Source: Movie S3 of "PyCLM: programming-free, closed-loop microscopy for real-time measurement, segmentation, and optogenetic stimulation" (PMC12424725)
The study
The authors build software that images, segments and light-stimulates many cells automatically. Here they use it to project moving light patterns onto cultured human MCF10A epithelial monolayers expressing OptoEGFR, a blue-light-activated EGF receptor that signals when clustered by light.

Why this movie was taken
It is one of a series testing different wave speeds. Left: nuclei labelled with an infrared-fluorescent Hoechst dye (grey). Right: the same image with the illuminated regions overlaid in teal; the overlay is the light pattern, not a cell signal. Horizontal bars 20 µm wide, spaced every 100 µm, travel at 50 µm/h. Blue light (450 nm) is given once per minute, with images every 5 min (20X spinning disk confocal). Clock is hh:mm after stimulation, 00:00 to 13:20. Scale bar 100 µm; panels appear squeezed horizontally, so the bar may not apply vertically.

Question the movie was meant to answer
How, if at all, do the cells and the sheet move under light waves of this speed?

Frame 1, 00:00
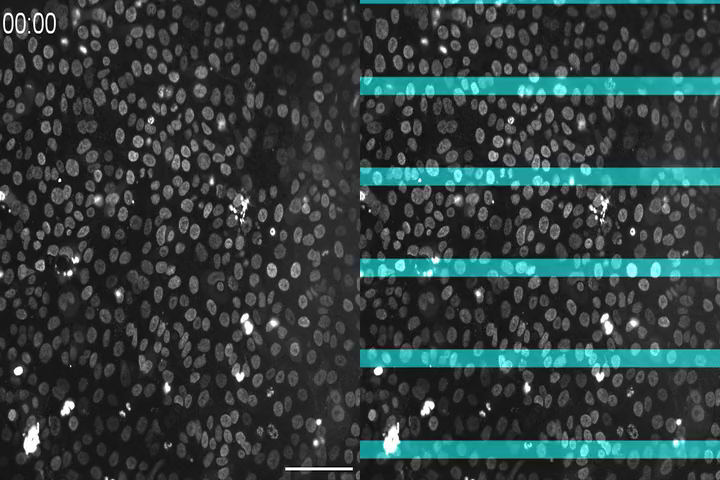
This is a confluent sheet of human MCF10A mammary epithelial cells, which adhere to their neighbours and to the substrate, so a cell that crawls or contracts pulls on those around it. Each cell carries OptoEGFR, which clusters under blue light and signals without ligand. EGFR normally feeds Ras–ERK and PI3K, which influence protrusion, actomyosin contraction and adhesion. In other epithelia, travelling ERK waves steer collective migration, often against the wave's direction.

The experiment imposes such a wave from outside. Each 20 µm bar covers a row about one or two cells deep. At 50 µm/h, a stationary cell would be lit for about 24 min every 2 h, roughly six or seven times in the movie. The question is whether cells turn these repeated pulses, with their moving front and back, into net displacement.

At time zero the sheet is densely packed and has no obvious common axis: the oval nuclei point in varied directions and look similar inside and outside the bars, as expected before a response. A closely paired set of compact chromatin masses within one bar is probably a dividing cell, while scattered very bright clumps are probably dead cells or debris. Only nuclei are labelled, so receptor activity, ERK and cell borders are not visible, and a single frame cannot show motion.

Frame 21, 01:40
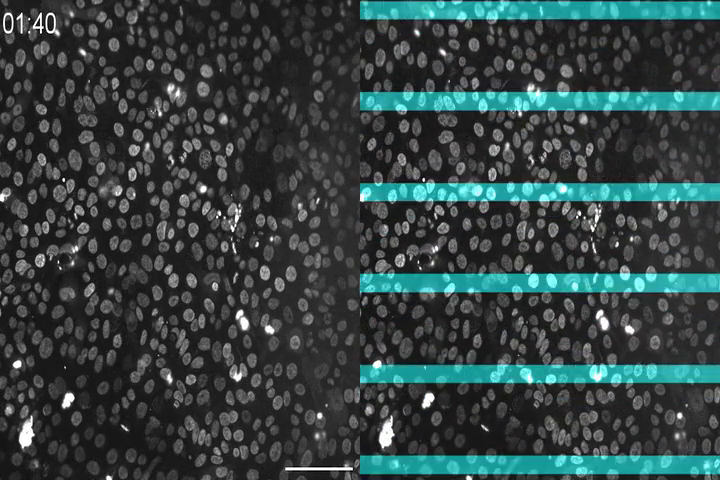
The sheet is rearranging locally while edging slightly along with the wave. In 100 min a typical nucleus moves about 6 µm, in varied directions, as expected when each cell's push or pull is restrained by attached neighbours. Averaged over some 480 tracked nuclei, however, the sheet moves about 3 µm the way the bars travel, mostly in the first hour and unevenly from place to place. Settling of the culture or stage could contribute. Light also leaves a mark: nuclei behind a bar move with it at about 3 µm/h, whereas those ahead hardly follow. The difference suggests that cells are drawn toward the lit row, through crawling or pull from neighbours, but it is too small to see by eye. The bars advance about 83 µm, so nearly every row has been lit once.

Meanwhile the cells keep cycling. Several nuclei condense into coarse chromatin, then narrow metaphase plates or separating pairs, both inside and outside bars. These cells were probably already in G2, since driving a resting cell to mitosis takes many hours. A fragmented, probably apoptotic nucleus also spreads into a string of pieces, perhaps dragged or engulfed by its moving neighbours.

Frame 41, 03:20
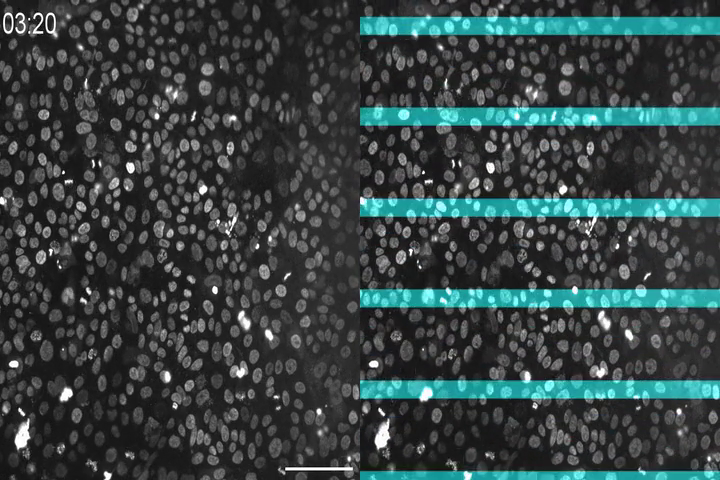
Division is now the sheet's most visible activity, but the cells are also moving in time with the light. Over 100 min the sheet gains almost no net displacement, and a typical nucleus moves about 4 µm. Averaged over hundreds of nuclei, rows ahead of a bar creep back toward it at about 1.7 µm/h while rows behind follow it at about 1.4 µm/h. Cells thus converge on the illuminated row, and the forward and backward phases nearly cancel. The excursion is about a micrometre, which local jostling hides. Crawling toward light, or contraction of lit cells pulling on neighbours, could explain it.

Metaphase plates and separating daughter chromosomes become numerous from about 02:00 and remain so through 03:20, with often ten or more cells visibly dividing. The coarse nucleus seen at 01:40 has condensed by 01:55, and other cells form paired daughters, adding small nuclei to the sheet. EGFR signalling may have hastened G2 cells into mitosis, since bursts of spreading ERK activity accompany G2/M progression in mouse skin (PMC4337632). Without an unlit control, a partly synchronised culture could explain the cluster equally well. One nucleus becomes compact and bright without dividing, perhaps an early sign of death or extrusion.

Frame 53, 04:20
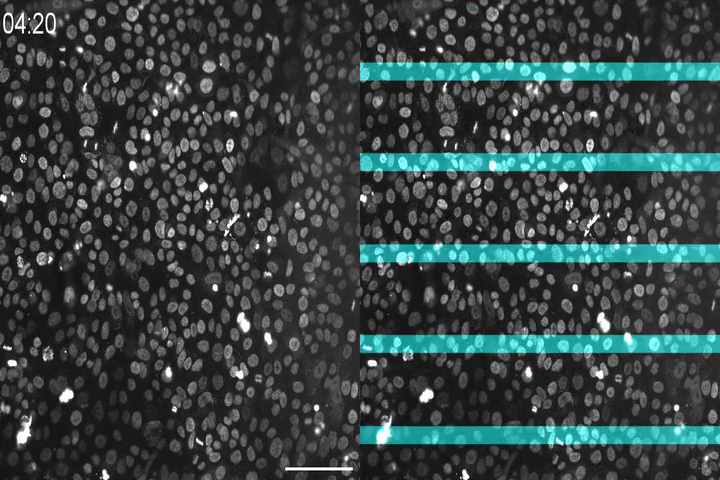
Division stays near its height until about 03:50, with a dozen or more cells visibly in mitosis, then eases to about eight by 04:20. Two nuclei with coarse, condensing chromatin at 03:20 form plates by 03:30; one has separated its chromosomes by 03:40, the other by about 03:55. A plate in another cell persists for about 20 min, probably while its chromosomes attach to the spindle. These brisk mitoses suggest that minute-by-minute blue light is not grossly blocking division.

More nuclei are condensing at 04:20, including cells within a bar, just behind one and midway between bars. Entry at different points in the light cycle argues against each pulse directly triggering mitosis, though the sample is small and a delayed effect remains possible.

The bars have advanced another 50 µm, and the small convergence on the light continues: nuclei ahead move back at about 0.9 µm/h and those behind follow at about 1.8 µm/h. The sheet gains only about 0.5 µm along the wave in the hour, because the two phases largely cancel. The compact, bright nucleus noted earlier has shrunk without dividing, which favours cell death.

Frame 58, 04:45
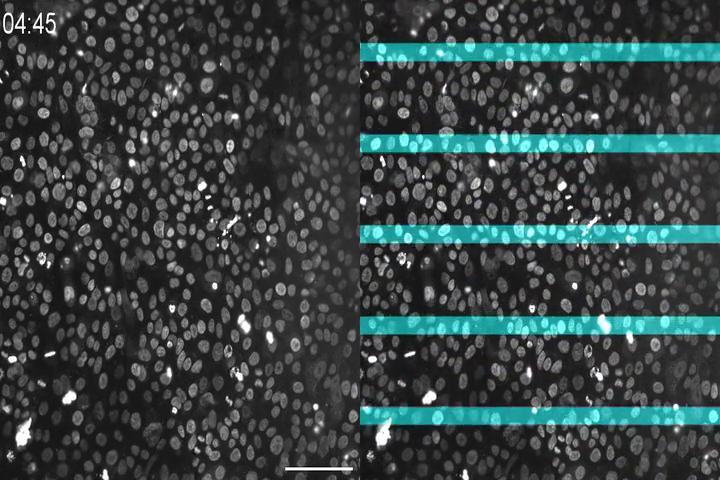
The sheet's main visible activity is still mitosis, and the cells that were condensing at 04:20 have now advanced through it. One, midway between bars, aligns its chromosomes into a plate by 04:35 and splits it between 04:40 and 04:45. That abrupt split is expected when the spindle checkpoint is satisfied and separase cuts cohesin. A cell lit at 04:20 has already separated its chromosomes by 04:30. Another, just behind a bar, forms a plate by 04:25 but keeps it through 04:45, so its checkpoint is probably still holding while kinetochores attach.

New cells keep entering: a nucleus between bars turns coarse by 04:25 and is a compact chromosome cluster by 04:40. Stages remain mixed both near and far from the bars, so these few cells show no strict light timing.

The bars advance about one bar width. Neighbouring interphase nuclei look still, but on average those ahead of a bar and those behind it approach each other at about 2 µm/h. Cells near the light therefore do share a movement; it amounts to less than a micrometre in 25 min, within the local jostling.

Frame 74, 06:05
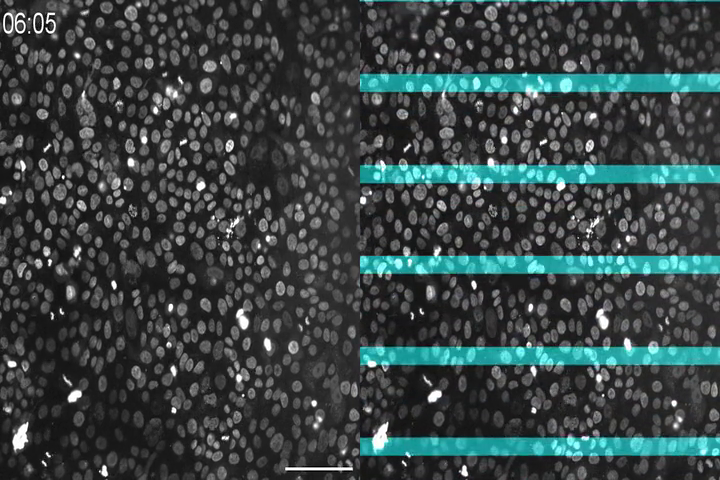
The sheet has now received roughly three pulses per row and is oscillating rather than migrating. Rows ahead of a bar move back toward it at about 1.4 µm/h and rows behind follow it at the same rate, so over 80 min the net shift is under 0.1 µm. The receptor is therefore still able to influence force or crawling after repeated pulses, but a bar moving at 50 µm/h outruns its cells, leaving each row pulled first one way and then the other. Crowding and cell contacts probably also restrain the movement.

The plate held at 04:45 has separated by 05:00, so its checkpoint delayed anaphase rather than arresting the cell. The daughter chromatin loses its bright, compact form by about 05:25, as expected when chromosomes decondense and nuclei re-form. In an unlit region, another nucleus goes from coarse chromatin at 05:40 to a plate by 05:50 and a separated pair by 06:05. A cell swept by a bar around 05:40 is condensing just behind it at 05:50 and has a plate by 06:05. Mitosis thus proceeds at different phases of the light cycle.

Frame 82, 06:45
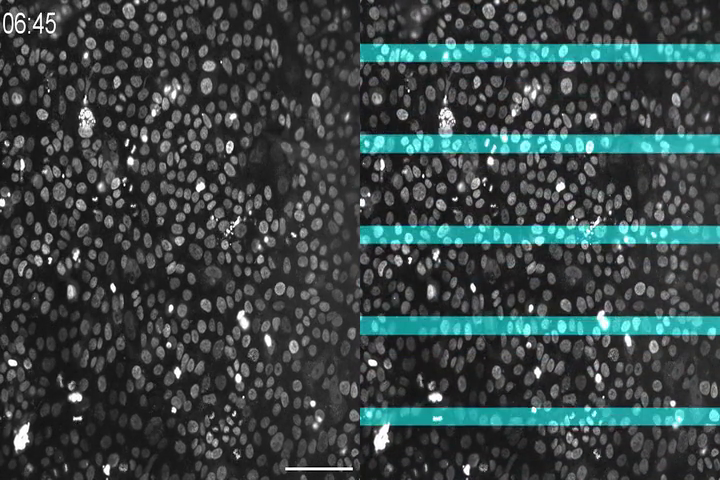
A multinucleate cell now condenses all its chromatin at once. Several closely packed, finely textured nuclei, distinguishable since the early hours, turn bright and thread-like together between 06:25 and 06:30 and form coarse clumps by 06:45. Such synchrony fits one shared cytoplasm in which CDK1–cyclin B activates throughout, although membranes are not visible and death remains possible. The cell was last lit about an hour earlier and the next bar only reaches its lower edge by 06:45, so that bar did not trigger condensation.

Lower in the sheet, three neighbouring cells divide within half an hour. One holds a plate at 06:05 and splits it by 06:15; two beside it form plates by 06:20 and split at about 06:35–06:40. Each makes two chromosome sets, leaving a tight cluster of small nuclei, as expected from normal bipolar divisions close together. Elsewhere, the cell that had a plate at 06:05 separates its chromosomes at 06:30, but the sets look irregular by 06:40–06:45.

The bars advance 33 µm, and nuclei ahead of and behind them still converge on the light at a combined rate of about 2 µm/h, with almost no net gain.

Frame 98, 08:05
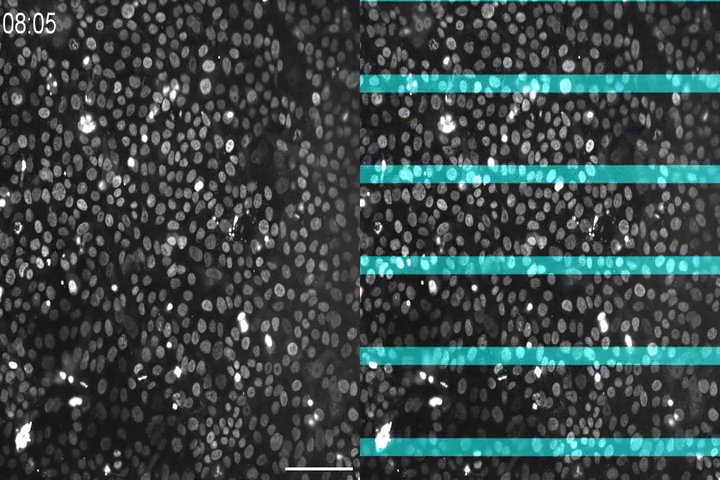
The sheet both loses and makes cells while its nuclei keep oscillating with the light. The multinucleate cell's chromatin rounds into a few bright lumps by about 07:15 and keeps them through 08:05 without a plate or anaphase, so a failed mitosis or apoptosis now looks likely. Lower down, the two chromosome sets that separated at 06:30 do not re-form nuclei; they become irregular clumps by 07:00 and two dense bodies by 07:40, probably death after a faulty division.

Beside the old apoptotic fragments, a healthy neighbour enters mitosis. Its large round nucleus turns coarse by about 07:30 and loses its outline by 07:40, leaving a dark space that is the dividing cell's own cytoplasm. A narrow plate stands there from 07:45 to about 08:00 and has faded by 08:05, so dying material nearby does not stop this cell from dividing.

Other plates form between bars at 07:00 and just behind a bar at 08:05. The bars advance 67 µm, bringing rows to about four pulses. Rows ahead move back at about 1.3 µm/h and rows behind forward at about 1.5 µm/h, leaving the sheet in place.

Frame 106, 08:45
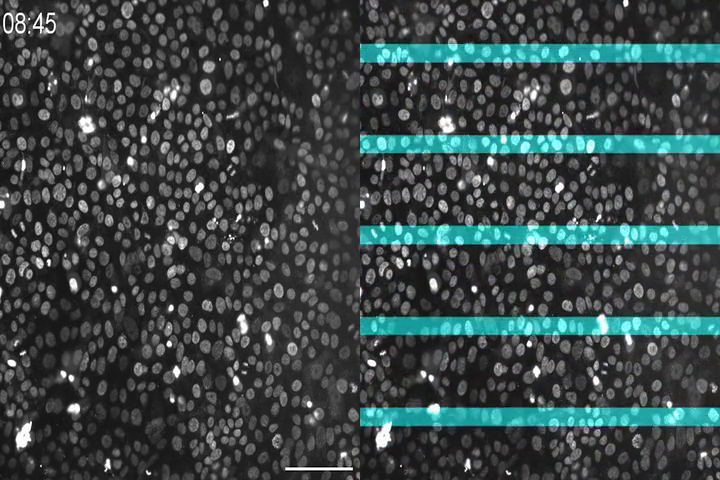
The cell beside the old apoptotic fragments completes its division. Its plate had faded by 08:05, and two small nuclei appear in the dark space between about 08:25 and 08:35 as daughter chromatin re-forms nuclei. The space therefore fills with the dividing cell's own daughters rather than by neighbours sealing a wound. The multinucleate cell's rounded chromatin lumps persist without anaphase, strengthening the case for death.

Mitosis continues at several phases of the light cycle. Just behind one bar, a plate at 08:40 splits into two chromosome sets by 08:45. Near the edge of the field, ahead of another bar, a cell passes from clumped chromatin at 08:05–08:10 to a plate by 08:15 and separated sets by 08:30, before the bar reaches it. Near the bottom, a cell is in prophase by 08:35–08:45.

The bars advance 33 µm. Nuclei ahead of and behind each bar approach it at a combined rate of almost 3 µm/h, so the response has not faded after four pulses, but it still produces back-and-forth motion rather than transport.

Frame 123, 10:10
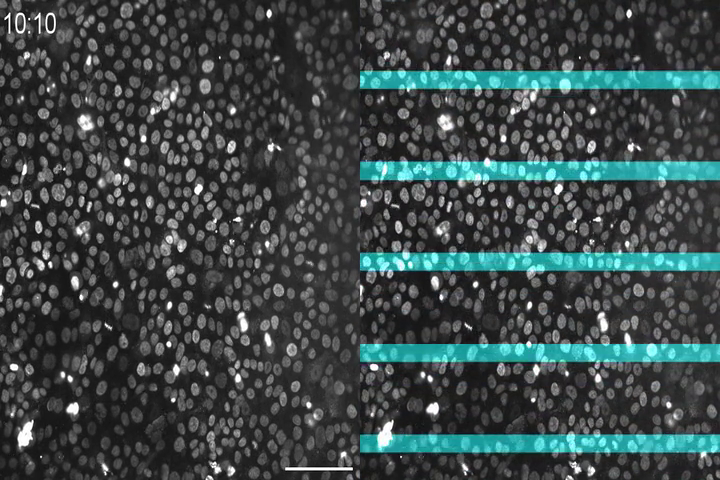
The sheet divides less often now, and one cell is delaying anaphase. It is coarse-chromatin just ahead of a bar at 08:45, forms a plate while lit by about 09:10–09:15, and still holds it unlit at 10:10. Some 55–60 min at metaphase, longer than the roughly 20 min plates seen before, suggests that the spindle checkpoint is sensing incomplete kinetochore attachment. Light or dye stress could contribute, but one cell cannot show that.

Other cells pass through briskly. One, unlit since a bar left it, turns coarse at 09:15, has a plate by 09:30 and splits it by 09:40. Another condenses ahead of a bar at 09:30–09:35 and splits at 09:55 as the bar arrives. A further plate with ragged edges lies between bars at 10:10. For stretches around 09:00 only the delayed cell is clearly in mitosis, perhaps because crowding slows the cycle.

A nucleus turns patchy and then into a bright fragmented body by 10:10, probably another death. The bars advance 71 µm. Rows still move back about 1.2 µm/h ahead of a bar and forward about 1.3 µm/h behind it, so five pulses keep evoking a response that cancels.

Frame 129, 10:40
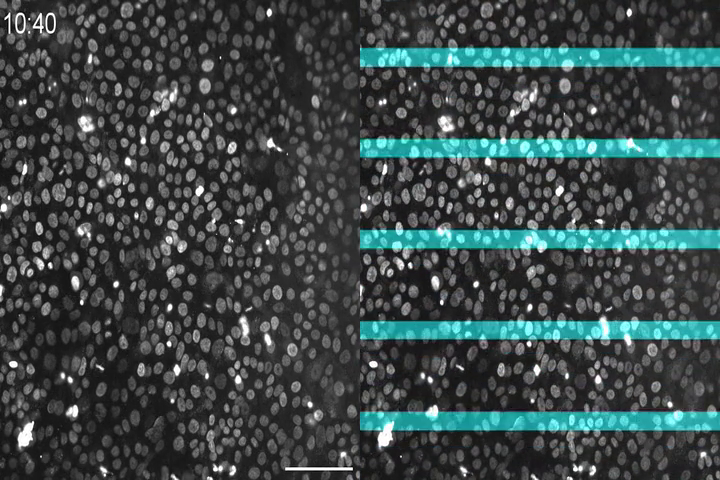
The sheet is still turning cells over in place. Between bars, the ragged metaphase plate rotates from steeply oblique to nearly level by 10:15. Cortical dynein pulling on astral microtubules probably swings the spindle, which helps set where the daughters will lie. The plate splits by 10:25, its chromosome sets part along the wave's axis, and the daughters are already broader and dimmer by 10:40. Two more cells have plates by 10:40, one between bars and one just ahead of a bar. The delayed cell still holds its plate, now for about an hour and a half.

Behind the uppermost bar, a close pair of bright compact bodies has grown up since about 10:05 with no plate before it, so it is probably a dying cell rather than new daughters. The fragmented body seen at 10:10 draws into a brighter head with a tail as a bar reaches it; one coincidence cannot implicate light. The multinucleate cell's lumps persist.

The bars advance 25 µm, and nuclei on either side of them converge at a combined rate of about 2.6 µm/h, a movement of only about half a micrometre each.

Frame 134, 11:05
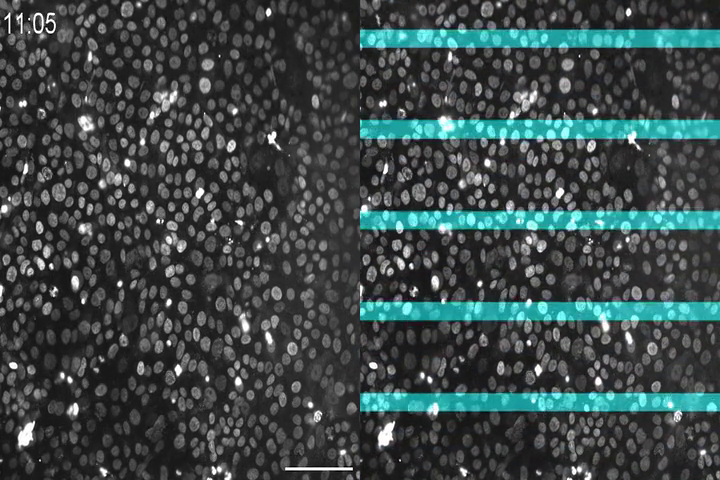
The sheet keeps dividing in place. The plate seen between bars at 10:40 splits by 10:55, as expected once the checkpoint is satisfied and spindle forces draw sisters apart. Both sets are still visible at 11:05 and are beginning to broaden. A second cell, with a plate just ahead of a bar at 10:45, splits it by 10:50 as the bar arrives, and its sets fade soon after. The cell that had delayed since about 09:10 loses its plate between 10:50 and 10:55 without chromosome sets that I can resolve. Slow exit, death or loss of focus could explain this.

Another nucleus becomes a ring by 10:55, suggesting prometaphase, and a further cell's chromatin is clumped by 11:05. Both lie just ahead of bars, over an hour after their last pulse, so immediate illumination is not needed for entry, though a delayed influence remains possible.

The bars advance about one width. On average nuclei behind a bar follow it at about 2 µm/h and those ahead move back at about 0.7 µm/h, so the rows still converge on the light without net transport.

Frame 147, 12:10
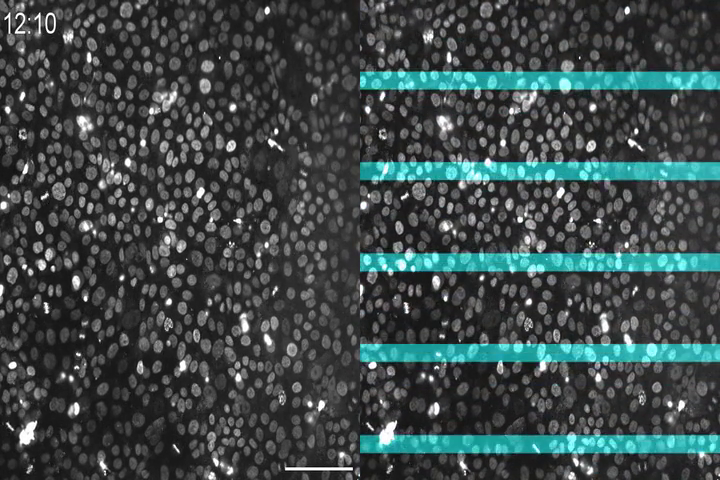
The sheet enters a modest new spell of mitosis while its nuclei keep oscillating in place. The cell with clumped chromatin at 11:05 makes a plate by 11:15 and splits it by 11:25, as the bar reaches it. The prometaphase ring nearer the top becomes two chromosome sets by 11:20. Behind a bar, about half an hour after its last light, a coarse nucleus at 11:55–12:00 becomes compact plate-like chromatin by 12:10.

By 12:10 about eight cells are visibly in mitosis, against three at 11:05: just behind a bar, within one, just ahead of one and midway between. This is well short of the early burst, and the scatter fits partial synchrony or chance better than a strict light trigger, though a variable delay could blur entrainment.

Another nucleus becomes bright and patchy ahead of a bar at 11:10–11:15, then shrinks to small dense fragments from about 11:35, probably apoptosis.

The bars advance 54 µm, bringing rows to about six pulses. Rows ahead still move back at about 0.9 µm/h and rows behind forward at about 1.3 µm/h, so the response outlasts six pulses but adds no drift.

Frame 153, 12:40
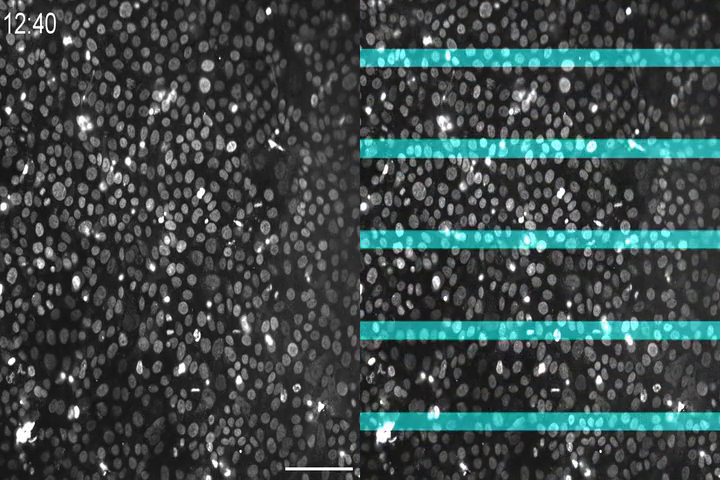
The mitoses seen at 12:10 run on to completion. A coarse nucleus just ahead of a bar at 12:10 has a plate by 12:20 and separates its chromosomes by 12:30, about when the bar reaches it. It condensed before this pulse, so this pulse cannot have triggered its entry. Behind another bar, the compact plate present at 12:10 splits by 12:20 and its daughters broaden by 12:40. New plates appear in unlit rows, one by about 12:30 and another by 12:35–12:40. Division is in progress both before and after light, so no pulse acts as a strict trigger.

A nucleus that was already bright becomes dense as a bar reaches it around 12:25–12:30, with no plate, possibly the start of death.

The bars advance another 25 µm. Two large neighbouring interphase nuclei look still as the uppermost bar passes from one to the other, but averaging over more than 700 nuclei shows rows ahead moving back at about 1 µm/h and rows behind following at about 1.3 µm/h. The response is spread thinly through the sheet rather than obvious in any one cell.

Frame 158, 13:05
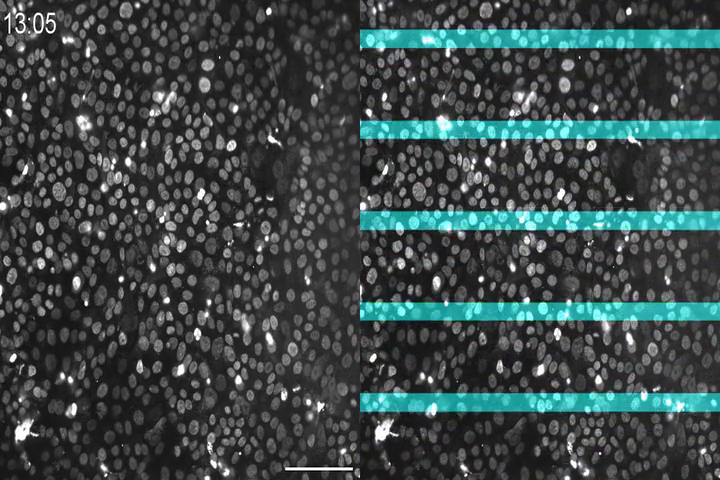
Mitosis is winding down to few visible plates while the sheet stays in place. The nearly level plate midway between two bars at 12:40 splits by 12:45, and its chromosome sets separate along the wave's axis. Both broaden and dim by 12:55–13:05 as the chromatin decondenses into daughter nuclei. One cell's orientation cannot show that light steers its spindle. The compact chromatin inside a bar at 12:40 is one daughter set of the cell that divided at 12:30, and it too re-forms a nucleus.

Ahead of another bar, a ring-like nucleus at 12:50 opens into a horseshoe and then a curved plate by 13:00–13:05, as expected in prometaphase and metaphase; its neighbour splits a plate by 12:55. By contrast, a bright nucleus just behind a bar turns two-lobed and then fuses into one dense mass without anaphase, which favours death.

The bars advance 21 µm. Nuclei behind follow at about 1.6 µm/h and those ahead move back at about 0.8 µm/h, so both the wave's rear and front move cells, by a fraction of a micrometre and in opposite directions.

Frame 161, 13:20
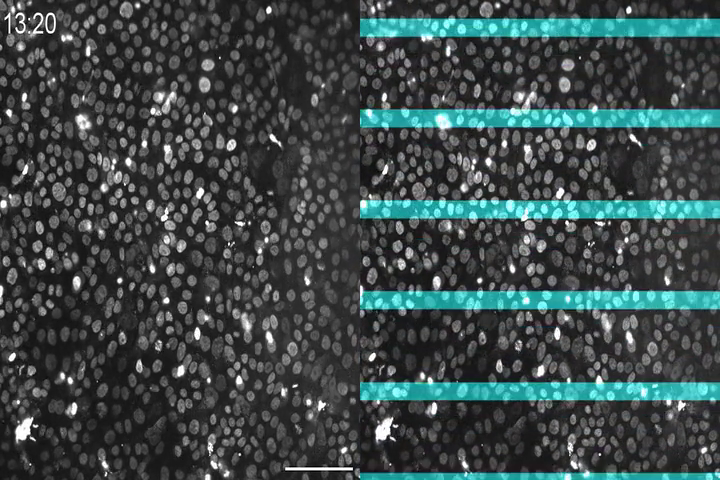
The sheet ends as it has behaved throughout, with individual cells changing state while the epithelium holds its arrangement. The curved plate ahead of a bar at 13:05 splits at 13:10–13:15, and a plate beside the largest debris splits by 13:15. Behind the second-lowest full bar, one nucleus becomes coarse by 13:15–13:20, probably entering prophase. Behind the lowest full bar, another forms a ring by 13:10 and clumped chromatin by 13:15, consistent with prometaphase. The dense nucleus behind the second bar still shows no anaphase, so death is likely.

The bars advance 12.5 µm, making about 667 µm in all, or six to seven pulses per row. Since 01:40 nuclei tracked to the end have gained on average less than half a micrometre along the wave, yet they rock by about a micrometre in each two-hour cycle, with an amplitude almost unchanged from the first pulses to the last. EGFR signalling has therefore not simply adapted away. A wave at this speed probably passes before cells can follow, and its two opposite pulls cancel. Without ERK or force reporters, how light produces the pull remains a guess.

